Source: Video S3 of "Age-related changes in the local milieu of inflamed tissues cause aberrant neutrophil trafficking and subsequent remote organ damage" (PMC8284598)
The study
The authors image living, anaesthetised young and aged mice to ask how age affects the way neutrophils interact with and cross the walls of small venules in inflamed tissue.

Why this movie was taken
Most of the imaging was done in cremaster muscle; this movie looks at a second tissue, the ear skin, of an aged wild-type mouse. The ear was injected with the inflammatory cytokine IL-1β (50 ng; the label reads 2 hours) together with a fluorescent anti-CD31 antibody marking endothelial cell (EC) junctions (magenta). Neutrophils (green) were labelled by intravenous anti-Ly6G antibody. Multiphoton z-stacks were taken at 1 min intervals and shown as 3D surface renderings in a single panel. For clarity, one neutrophil was digitally isolated from the other labelled neutrophils. The printed clock, read as h:min, runs from 00:38 to 00:42. Scale bar 4 µm.

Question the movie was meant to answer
How does a single neutrophil move and change shape relative to the endothelial junctions of an inflamed ear-skin venule in an aged mouse?

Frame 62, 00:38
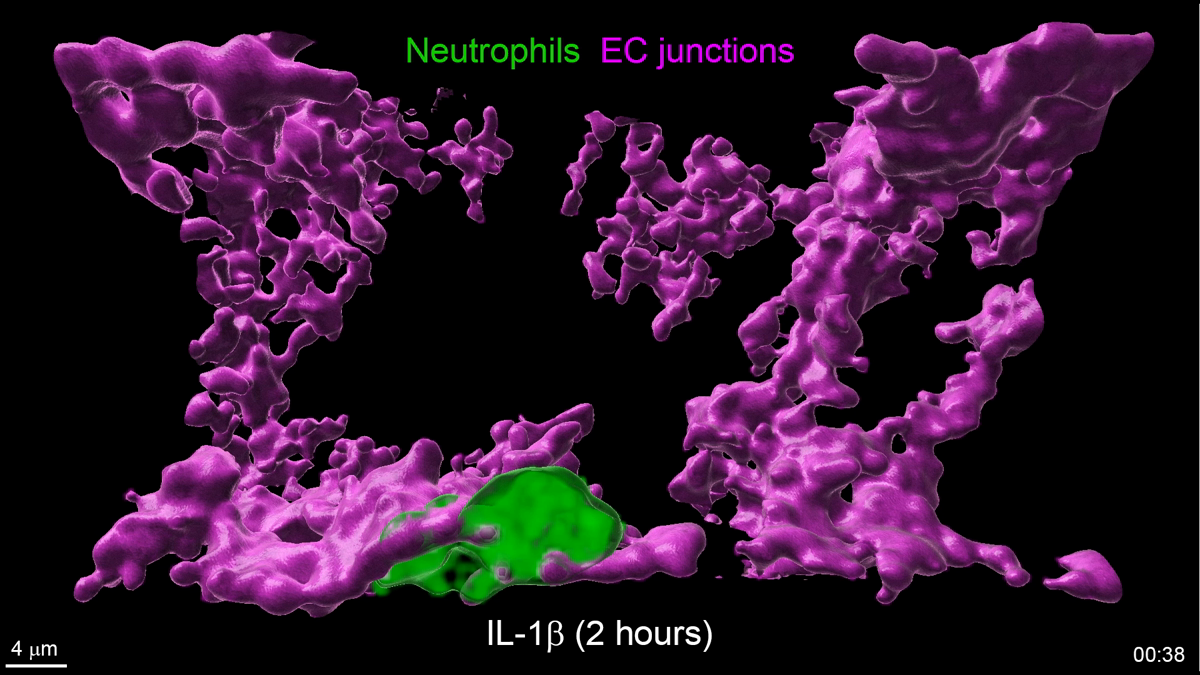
The system is a small venule in the ear skin of an aged mouse, where endothelial cells line the vessel and seal to one another at junctions rich in CD31. From other work, IL-1β makes venular endothelium display adhesion molecules and chemokines, so passing neutrophils stick, crawl on integrins and squeeze out, mostly between neighbouring endothelial cells. The junction must part locally and then reseal. A neutrophil within a junction is not always committed to leaving: in some inflamed venules, cells reverse back into the lumen. The movie follows one Ly6G-labelled neutrophil to see which way it moves and how it deforms.

The neutrophil is already engaged with the junctions. Its body is split into a large rounded lobe and thinner, irregular extensions, with a CD31 strand running across it between the two. That strand breaks off over the cell and appears to resume beyond it, leaving a gap of a few micrometres, which probably marks an opening the cell is passing through, though patchy CD31 labelling elsewhere in the wall makes this uncertain. The uneven shape fits a soft cell threading a tight passage. One frame cannot tell direction; I would guess the lumen is the open space above, but later frames must show which lobe grows.

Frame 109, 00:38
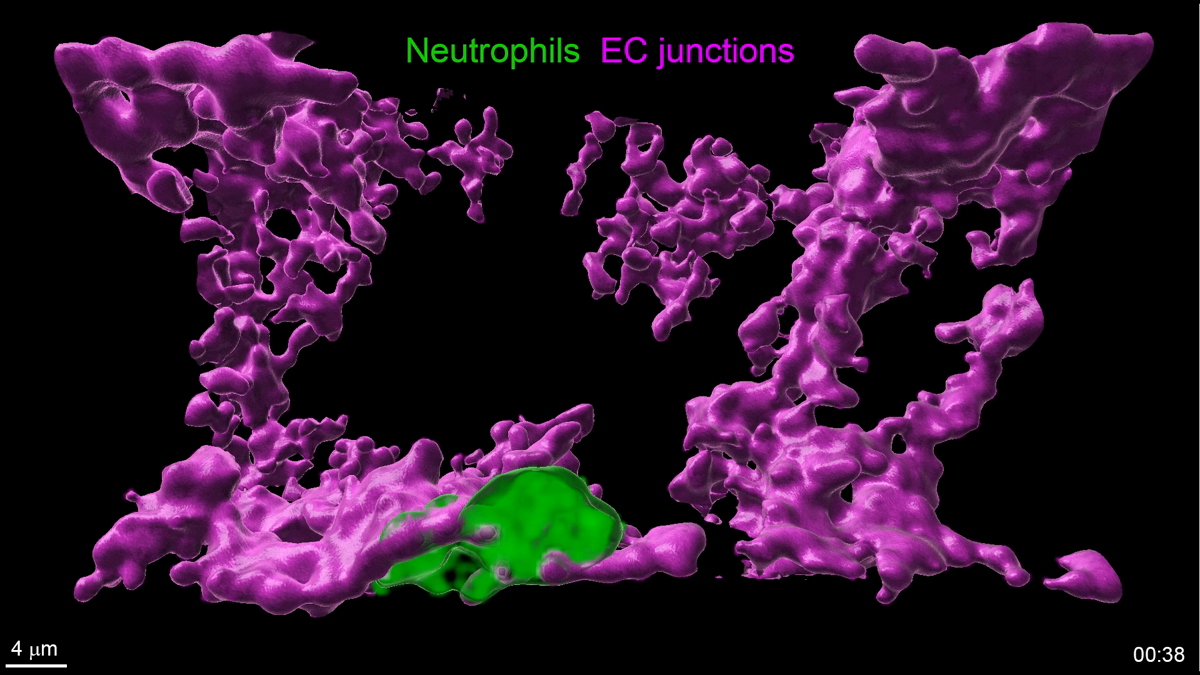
The neutrophil and the endothelial junctions have not moved, because the clock still reads 00:38 and this is the same z-stack held on screen. The stillness therefore says nothing about whether the cell has paused or the junction is stable. Neutrophils can reshape noticeably within a minute, so the next stack is the first real test of direction.

One detail tempers the earlier reading of the gap. Between the two broken ends of the CD31 strand, a small island of CD31 shows at the neutrophil's surface. The junction may therefore not be fully cleared here: part of it could be pushed aside or hidden by the cell body, with only fragments showing. An opening between endothelial cells remains the likeliest explanation, but its true width is uncertain, and whether the neutrophil is leaving the vessel or returning is still open.

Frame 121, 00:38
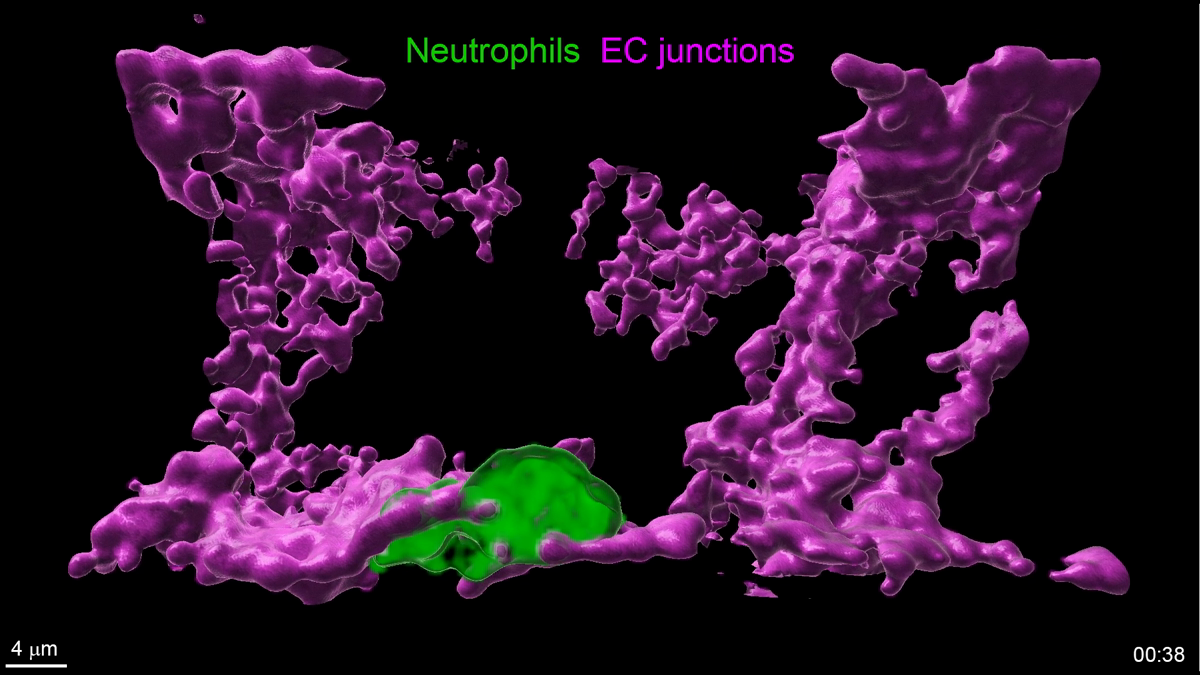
The neutrophil and the endothelium show no new behaviour here: the clock still reads 00:38, and the view of the same stack is simply tilting. The lobe's apparent rise, and the junctional CD31 disappearing behind it, are therefore changes of viewpoint, not the cell advancing or the junctions coming apart.

The lower angle does help show how the cell sits in the wall. Its large lobe bulges from the junctional layer into the open space, probably the lumen, while its thinner, irregular parts lie at and below the broken CD31 strand. That fits a neutrophil straddling the junction with much of its body on the presumed luminal side. The break in the strand persists from this angle, so it is less likely to be an accident of one view, although weak CD31 labelling could still produce it. The same shape would suit a cell starting to leave or one coming back, so direction remains open.

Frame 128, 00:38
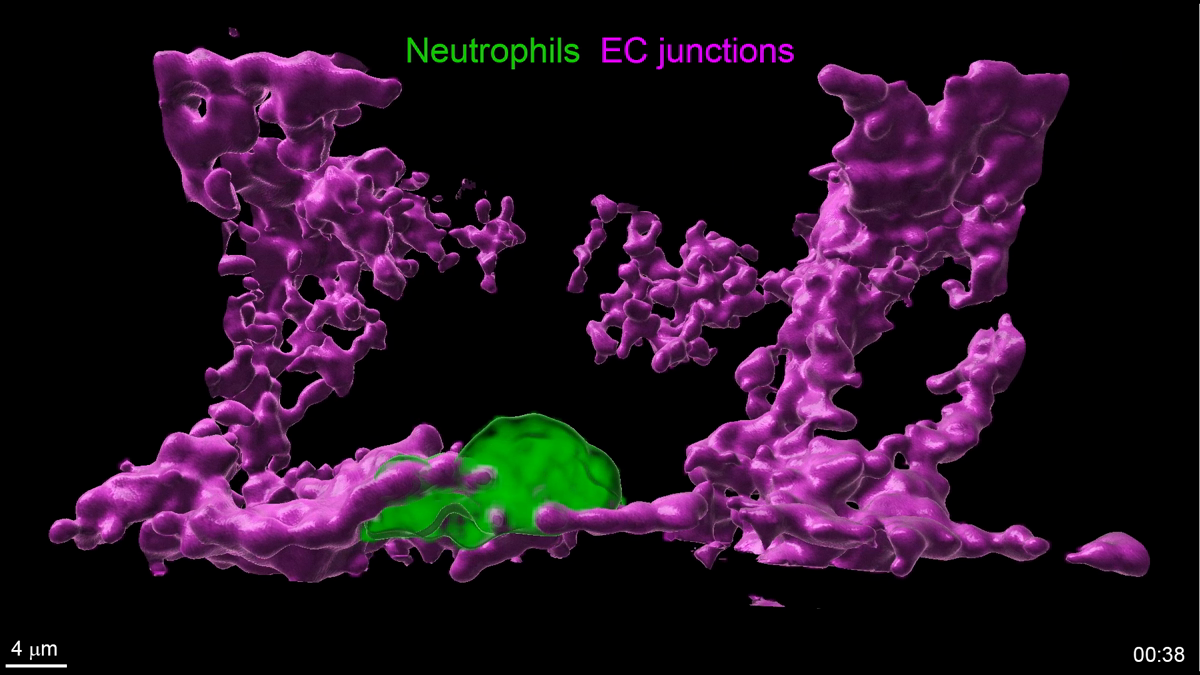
The neutrophil and the endothelial junctions are still at 00:38, and the same stack keeps tilting toward a side-on view, so the lobe's apparent growth is not movement into the open space.

This angle does refine where the cell sits. Most of its visible bulk forms a dome standing several micrometres above the CD31 strand, on the presumed luminal side. The thinner part lies low, tucked beneath one arm of the broken strand and reaching about 3 µm below it, but only about 1 µm below the other arm. Some CD31 is also visible beneath it. The neutrophil therefore probably extends past part of the junction without having cleared the whole wall, which would suit either an early exit or a return in progress. The break in the strand and the CD31 island within it persist, which supports a local disturbance of the junction but not a proven full-thickness opening.

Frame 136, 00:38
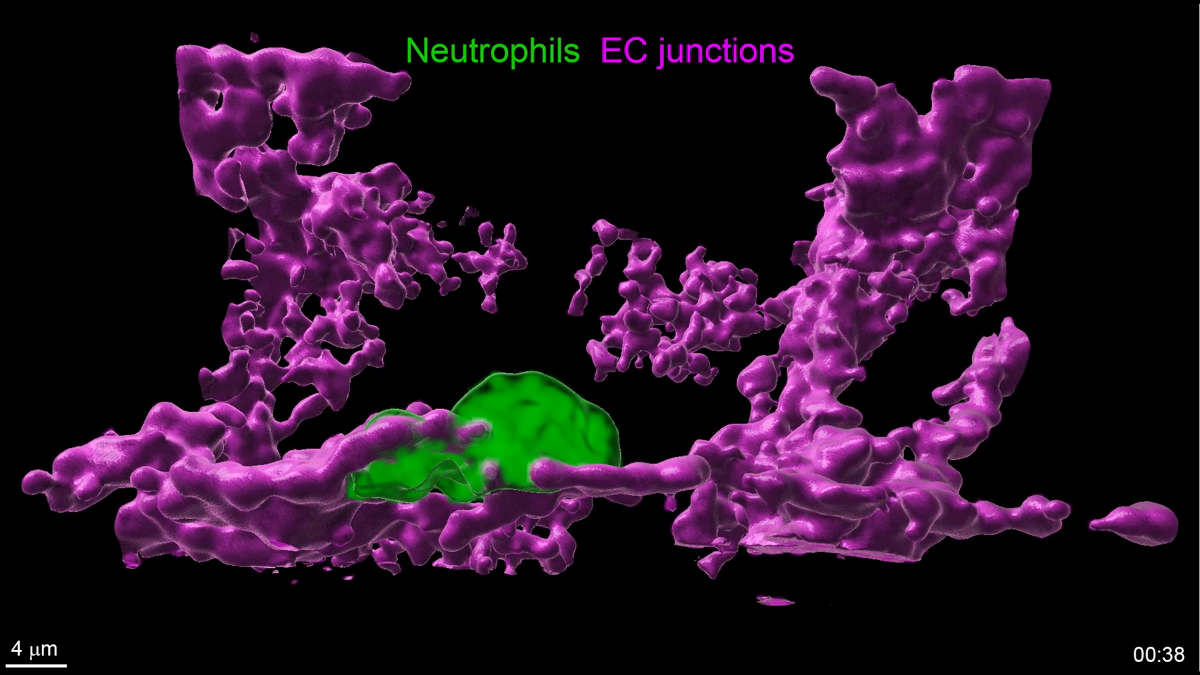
The neutrophil and the endothelial junctions are still at 00:38. The same stack is being tilted to look slightly from beneath the wall, so the dome has not grown and the CD31 network appearing below the cell is not new junction.

From this angle the neutrophil clearly lies on both sides of the CD31 strand: a thin rim shows just above it, and a broader sheet with a folded edge spreads beneath it, continuous with the dome through the break. This strengthens the reading that part of the cell has passed the strand, though CD31 below the sheet means it need not have cleared the whole wall. The strand's broken ends and the small island fade where the cell's translucent surface covers them, so the neutrophil probably wraps the junction's edges, and the true opening may be narrower than the visible gap. Direction still awaits the next stack.

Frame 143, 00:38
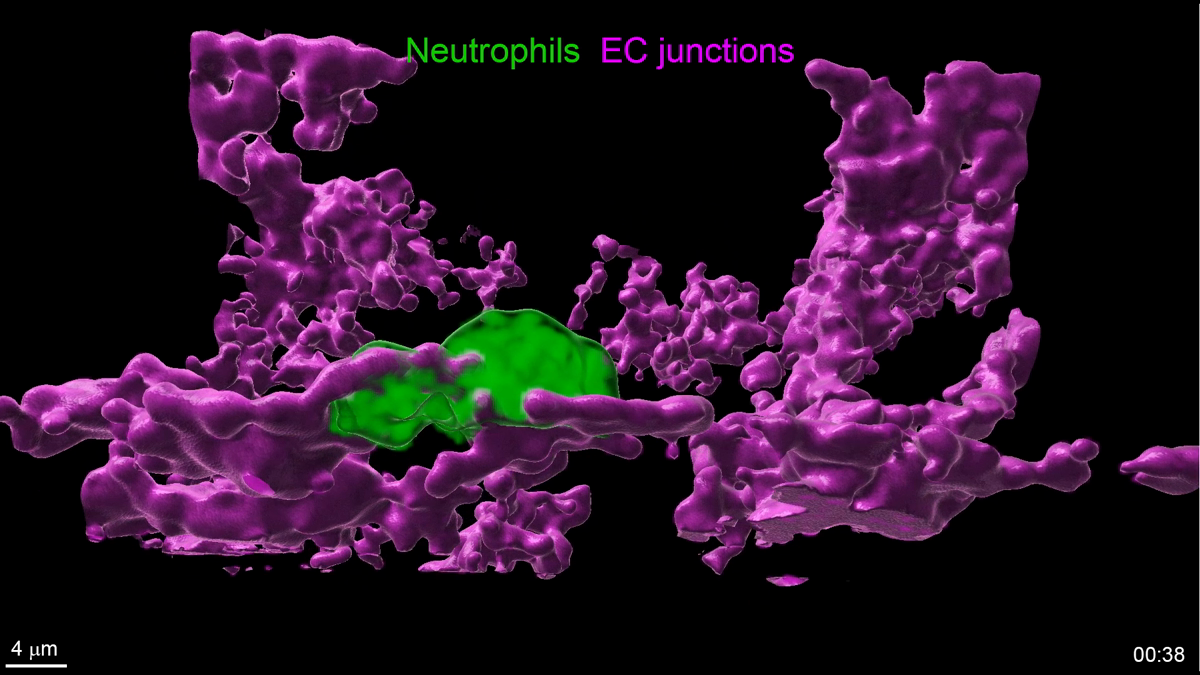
The neutrophil and the endothelial junctions are still at 00:38. The viewpoint keeps swinging beneath the same stack, so the dome's flattening and the widening space under the cell are not retraction or junction opening.

The lower view separates the neutrophil's thin, folded underside from the CD31 beneath it: a dark space now lies between part of its lower edge and the next CD31 ridge. That ridge meets the cell only beneath the dome, close to the small CD31 island, so it says little about how far the thin part has crossed. The dark space need not be a hole either, because anti-CD31 labels mainly junctions and leaves endothelial cell bodies largely unseen.

The broken strand and its small island still meet the neutrophil's surface, which keeps a junction-straddling position likely. Whether the cell is leaving or returning remains untested.

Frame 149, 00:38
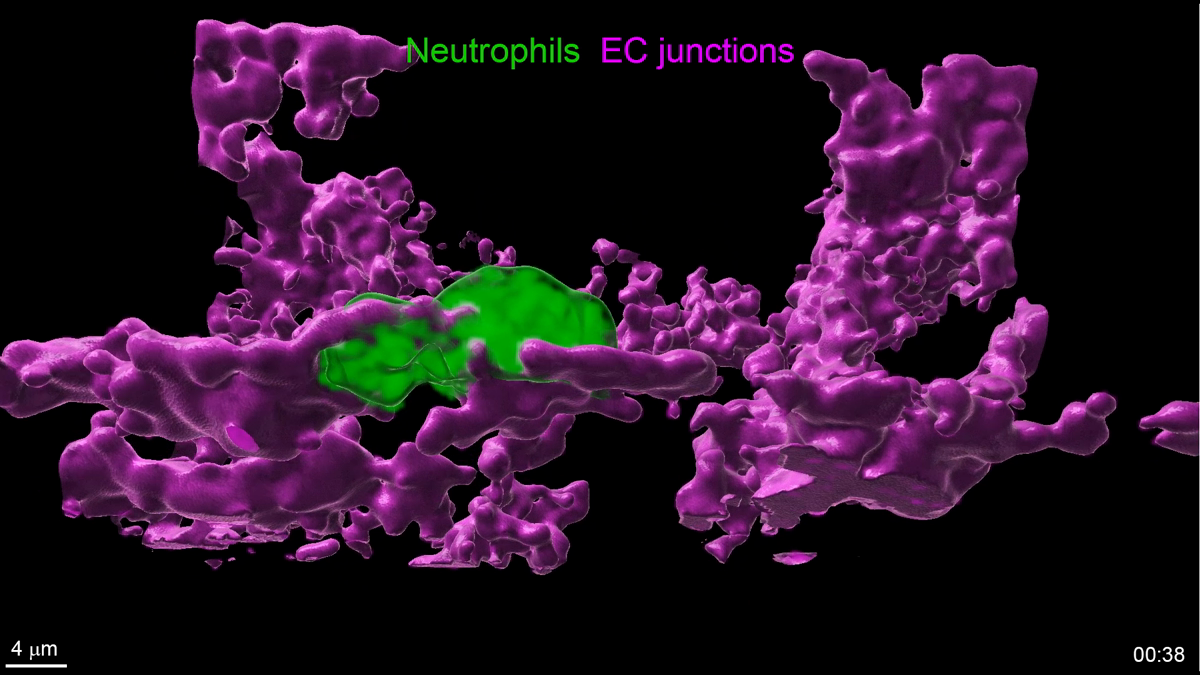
The neutrophil and the endothelial junctions show no new behaviour: the clock still reads 00:38, and the same stack continues to tilt. The cell's upward shift and the widening gaps between the CD31 ridges are viewpoint, not migration or loss of junctional contact.

What stands out from here is the path of the junction itself. One arm of the broken CD31 strand arches over the neutrophil's thinner part, while the other runs nearly straight along the base of the dome, so the two ends do not line up. The small CD31 island is not isolated: from beneath it is the tip of a short branch rising from the CD31 ridge under the dome. The cell may therefore sit where several endothelial borders meet, with its bulk pushing their margins apart unevenly. Endothelial borders are naturally wavy, though, so without a view of this junction before the cell arrived, displacement is only a probable explanation. The neutrophil's direction remains unknown until the next stack.

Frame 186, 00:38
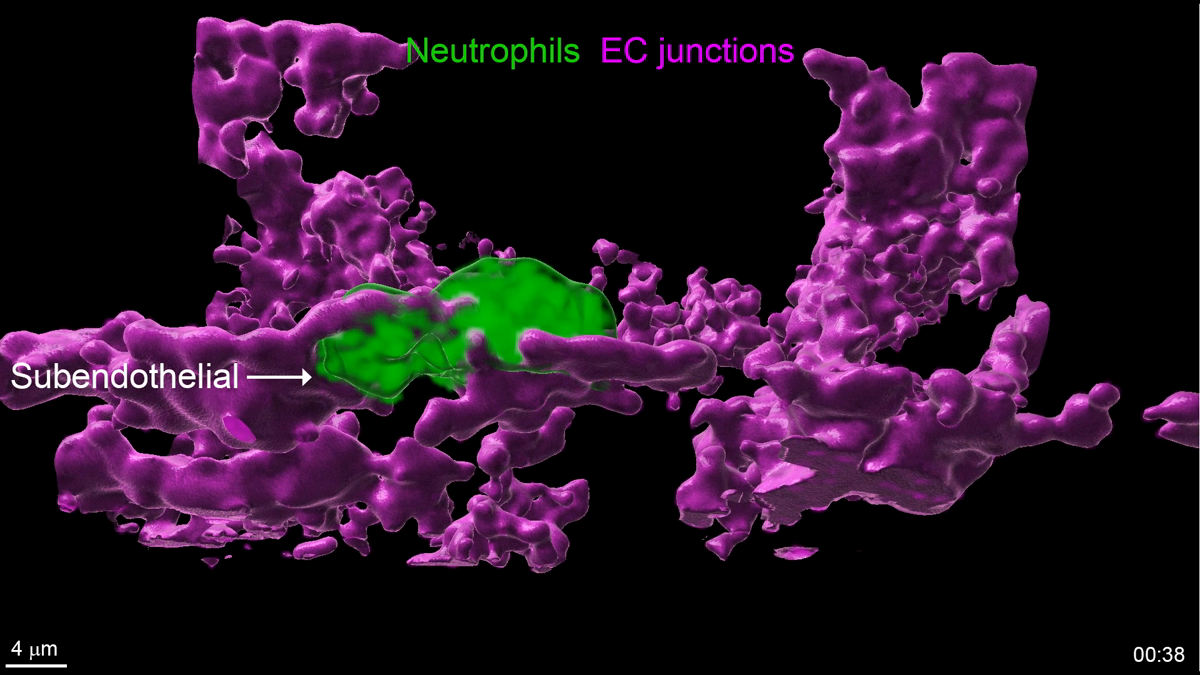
The neutrophil and the endothelial junctions have not moved, as this is still the 00:38 stack, but the authors now mark the cell's thin, folded part as subendothelial. By their reading, this part has already passed the endothelial layer, while the dome stands on the opposite, presumably luminal, side of the CD31 strand. That supports a cell straddling the junction.

From other work, the subendothelial space is a narrow gap between endothelial cells and the pericytes with their basement membrane, where neutrophils often crawl before finding an exit (PMC9672103). A flattened, irregular shape would suit such a confined space, but neither pericytes nor basement membrane are labelled here, so that layer is inferred. The label gives position, not direction: growth of the subendothelial part would indicate exit, and its shrinkage into the dome would indicate return to the lumen.

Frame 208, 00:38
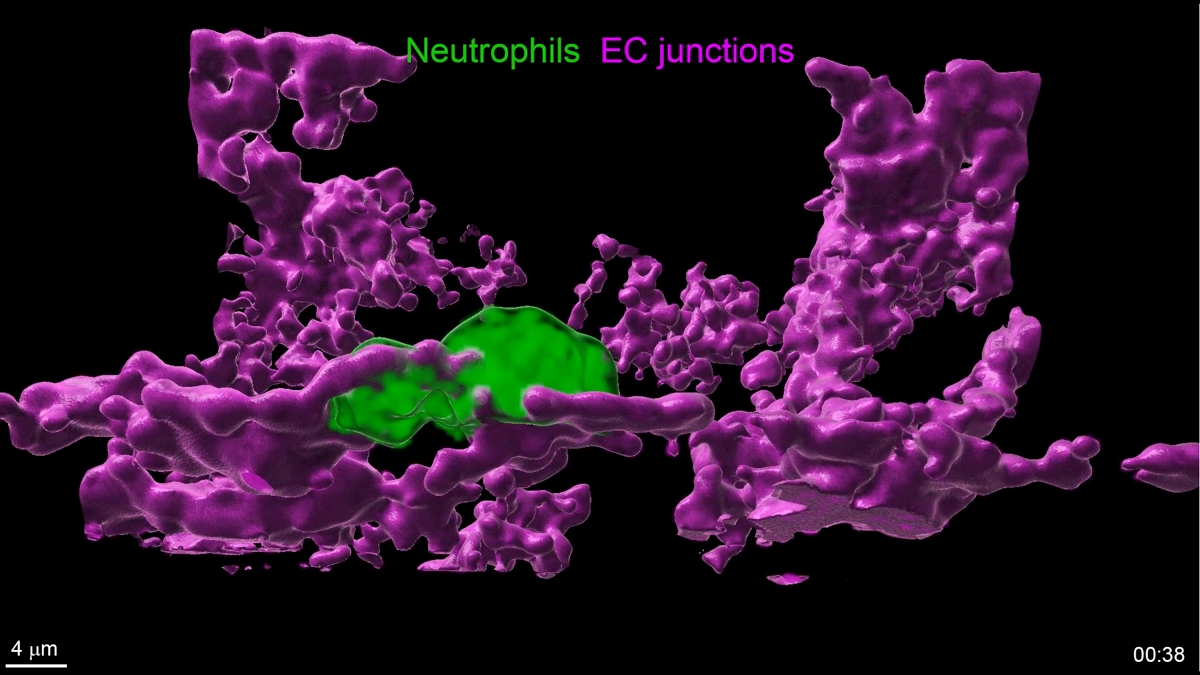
The neutrophil and the endothelial junctions have not changed: this is still the 00:38 stack, now tilting back toward a side-on view. The dome's greater height and the CD31 reappearing behind it are therefore viewpoint, not the cell pulling back into the lumen or junctions reforming.

The returning angle keeps the same arrangement, with the dome on the presumed luminal side and the subendothelial part beneath the arching CD31 arm, so the straddling position does not depend on one view. The small CD31 island still continues into the ridge under the cell as a short branch. The neutrophil may therefore be crossing where the arching arm, the straighter arm and this branch converge, as at a corner shared by several endothelial cells. T cells are known to use such corners in brain endothelium (PMC8121105), though overlap in depth could mimic convergence here. Direction still awaits the next stack.

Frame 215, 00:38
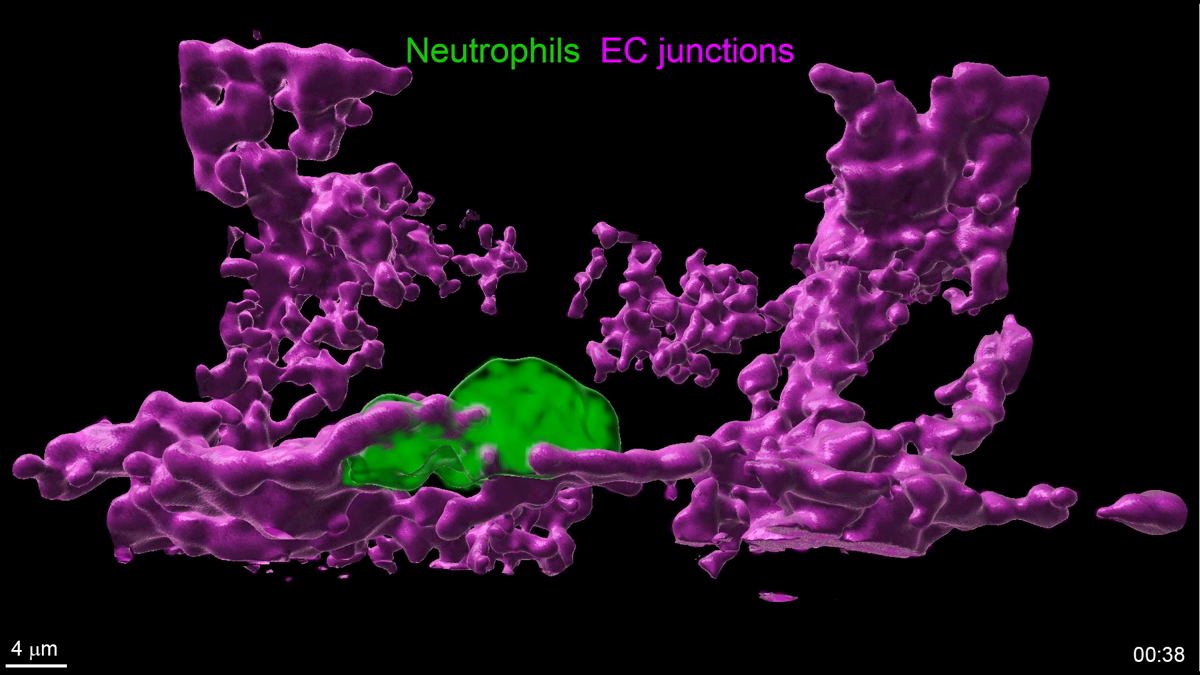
The neutrophil and the endothelial junctions are unchanged, because this is still the 00:38 stack tilting further toward side-on. The flattening of the subendothelial part and its closeness to the CD31 below are viewpoint, not withdrawal toward the lumen.

The lower angle clears the background behind the dome. It now stands free of the CD31 patches on the far side, in open space flanked by CD31-bearing wall, which strengthens the reading that this part is in the lumen and held only at its base. A thin rim of the cell also still shows above the arching CD31 arm, so the neutrophil probably lies on both sides of that arm as well as filling the break.

The short CD31 branch now looks almost like an island, because it is foreshortened and the neutrophil's thin lower edge passes in front of it. Its link to the ridge, seen from beneath, still stands, and so does a possible crossing where several borders meet. Direction is still untested.

